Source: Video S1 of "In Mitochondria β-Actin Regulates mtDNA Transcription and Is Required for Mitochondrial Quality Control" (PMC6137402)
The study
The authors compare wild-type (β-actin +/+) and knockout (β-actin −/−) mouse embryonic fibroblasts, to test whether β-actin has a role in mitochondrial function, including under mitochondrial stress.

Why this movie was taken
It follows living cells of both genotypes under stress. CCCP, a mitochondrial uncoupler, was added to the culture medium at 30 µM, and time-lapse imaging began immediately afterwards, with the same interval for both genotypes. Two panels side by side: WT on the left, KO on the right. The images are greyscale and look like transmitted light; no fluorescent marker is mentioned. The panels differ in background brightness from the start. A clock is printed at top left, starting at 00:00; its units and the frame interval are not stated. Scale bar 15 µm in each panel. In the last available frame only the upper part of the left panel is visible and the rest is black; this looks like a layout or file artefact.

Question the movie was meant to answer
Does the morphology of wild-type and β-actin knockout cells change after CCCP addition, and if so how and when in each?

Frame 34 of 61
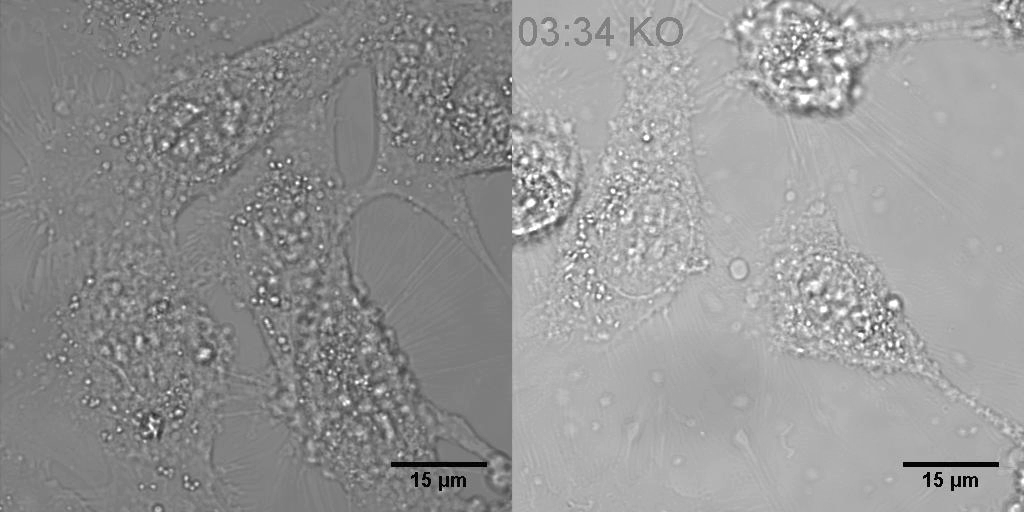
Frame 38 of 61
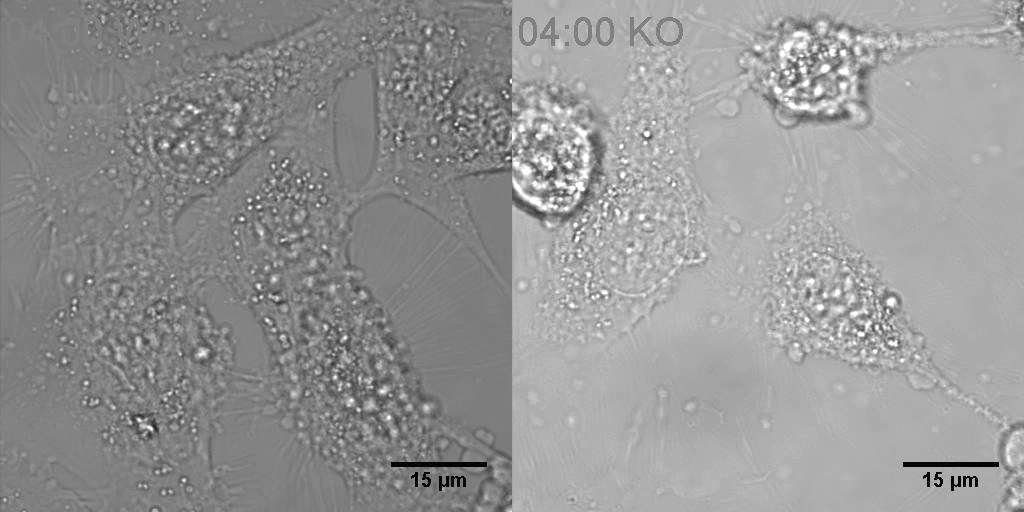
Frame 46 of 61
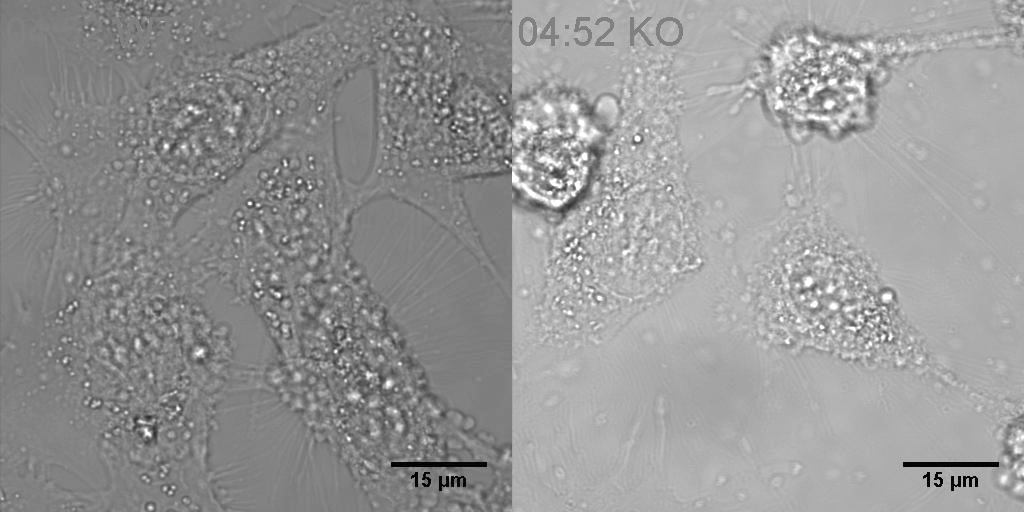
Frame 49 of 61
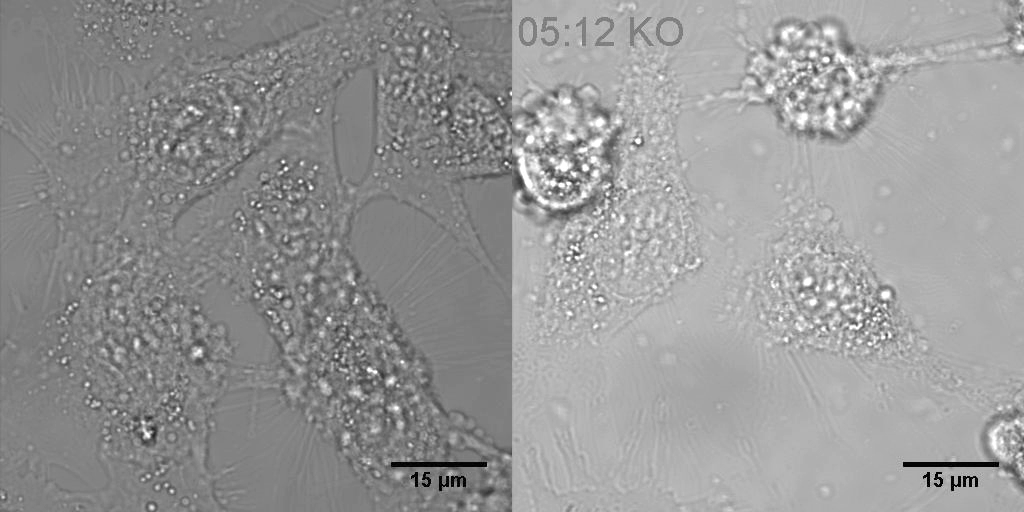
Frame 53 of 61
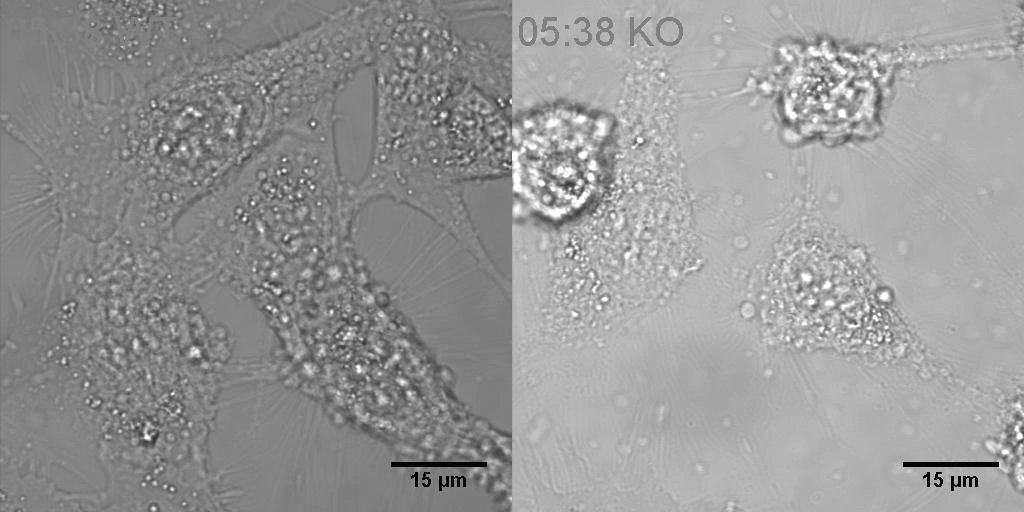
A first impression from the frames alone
Broad wild-type cells may be losing their thin lamella slowly while their bodies look unchanged. Faint parallel streaks lie beyond the upper left-hand cell from frame 1. From about frame 37 they stand out as a comb of fibres with concave arcs between them, and from about frame 46 long fibres and a curved edge appear lower down. Scalloped edges strung between fibres are typical of a sheet pinned at old adhesions as it withdraws. The clear space beside the lower left-hand cell also widens. The statement that most wild-type cells stay broad may therefore miss slow retraction in low-contrast lamella, making the genotype difference partly one of rate. A focus shift toward the substrate could sharpen existing fibres, but new arcs and widening space are harder to explain that way.

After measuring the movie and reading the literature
Some wild-type cell edges also slowly draw back
In the one normal-cell field filmed right after an uncoupling drug was added, 6 of 9 measured cell edges drew back, one thin edge by about 8 µm, while most cell bodies stayed spread; without an untreated film the drug cannot be named as the cause.

What cannot be tested comes first. There is no vehicle, pre-drug or replicate recording, so whether CCCP causes the motion is open. Footprint area could not be measured because thin lamella and bare glass look alike.

What is seen: in the single wild-type field, 6 of 9 measured edges withdrew and 3 stayed flat. The clearest slow case is the thin sheet left of the upper-left cell. Its edge travels about 8 µm in 59 frames, almost linearly, leaving a fan of fibres with scalloped edges between them. The trace scores 0.99 against at most 0.80 in 60 shuffled controls, and the accepted neighbouring rows give 4.5-8.3 µm. The other slow edges move less, 1.7-3.8 µm.

The first reader was right that thin edges withdraw, but dated it too late: motion runs from the first frames and arcs show by frames 10-20. Part of the cue was also misleading. The upper comb exists at frame 1, barely moves and mostly gains contrast as the nucleus does. The gap beside the lower-left cell first shrank, then widened, and more than half of the widening followed the right-hand cell pulling away after frame 53.

Drift does not explain the left bay: the best fixed mark moves at most 1 px in x at frames 40-60, and the lower-left body moves the other way. Vertical drift of about 1 µm is not excluded and weakens the smallest edge values.

On genotype, the four speeds I could read overlap: WT 0.145 and about 0.8, KO about 0.4 and about 2 µm per frame, the last three approximate. By eye, 3 of 5 KO cells round up and bleb, against 0 of 4 WT cells fully rounding, although one WT cell contracts and blebs at its margin. So rate may contribute, but the end state differs too, and one field per genotype cannot settle it.

Ordinary motility remains a serious rival: three WT edges do not withdraw, and untreated WT bodies in mmc3 move up to 2.5 µm. The other two movies show no cell edges. The clock is probably minutes:seconds, since the paper's '30-min' MPP+ series reads 30:00, but that is inferred for this movie.

The passages read mention only KO shrinkage, and Figures 1, 4 and S1 plot no edges. Edge retraction is routine in fibroblasts. I judge this a real but small unreported detail. An untreated movie with interference reflection would decide its cause.

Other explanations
(1) Focus shift sharpening old fibres: explains much of the upper comb, not an edge moving 52 px; about 5% as the whole explanation. (2) Stage drift: x drift is too small and the lower-left body moves the opposite way; y drift up to about 1 µm remains possible; about 2% for the bay, more for the smallest edges. (3) Ordinary motility unrelated to CCCP: not excluded, 3 of 9 edges flat, untreated bodies move up to 2.5 µm; about 33%. (4) Handling, light or medium change: not excluded without a vehicle control; about 15%. (5) Pull by the right-hand neighbour: explains most late gap widening, perhaps the lower-left edge, but not the left bay on the far side. (6) The bay edge belongs to an out-of-frame cell: about 10%; outlines are faint.

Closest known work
Nearest opened: PMC6137402, same movie; reports KO shrinkage, no WT retraction in passages read. Left as new: only the description that some WT edges withdraw in that field. PMC8328520 (opened by keyword): kymographs of protrusion and retraction in mouse fibroblasts expressing actin isoforms, with no uncoupler in passages returned; shows that edge retraction is routine there and that γ-actin coding cells spread less; differs in having no CCCP. PMC7463699 (opened by keyword): spontaneous fibroblast rear retraction by phase imaging, no CCCP. PMC3439697 (opened by keyword): FCCP or valinomycin for 7 days keeps stellate cells small and round; days, other cell type. PMC4899852 (opened by keyword): protonophores acidify cytoplasm and lower ATP within minutes; possible mechanism, no retraction in passages read. PMC10550287 (opened by keyword): Mfn2 loss raises RhoA and myosin activity in MEFs; no uncoupler-induced retraction in passages read. Ten title/abstract searches gave no paper on minute-scale retraction of WT MEFs under CCCP; weak evidence of absence.

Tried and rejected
Whole-panel low-texture area as footprint: cannot tell lamella from glass. Sub-window phase correlation: errors 0.85-0.99. Fibre template matching in right bay and lower fibres (r 0.13-0.49) and bay fibres (r 0.16-0.65): too weak; only the lower-left mark is used. Lamella granules: r 0.40. First lens and notch traces in a check had mixed polarity and both lens traces followed one interior line; redone on dark borders in a check. Row 130 trace and KO broad-edge trace jump. First bay trace stalled near frames 50-55; a clipped version did not. One script crashed part-way; its body-motion part was redone in a check.

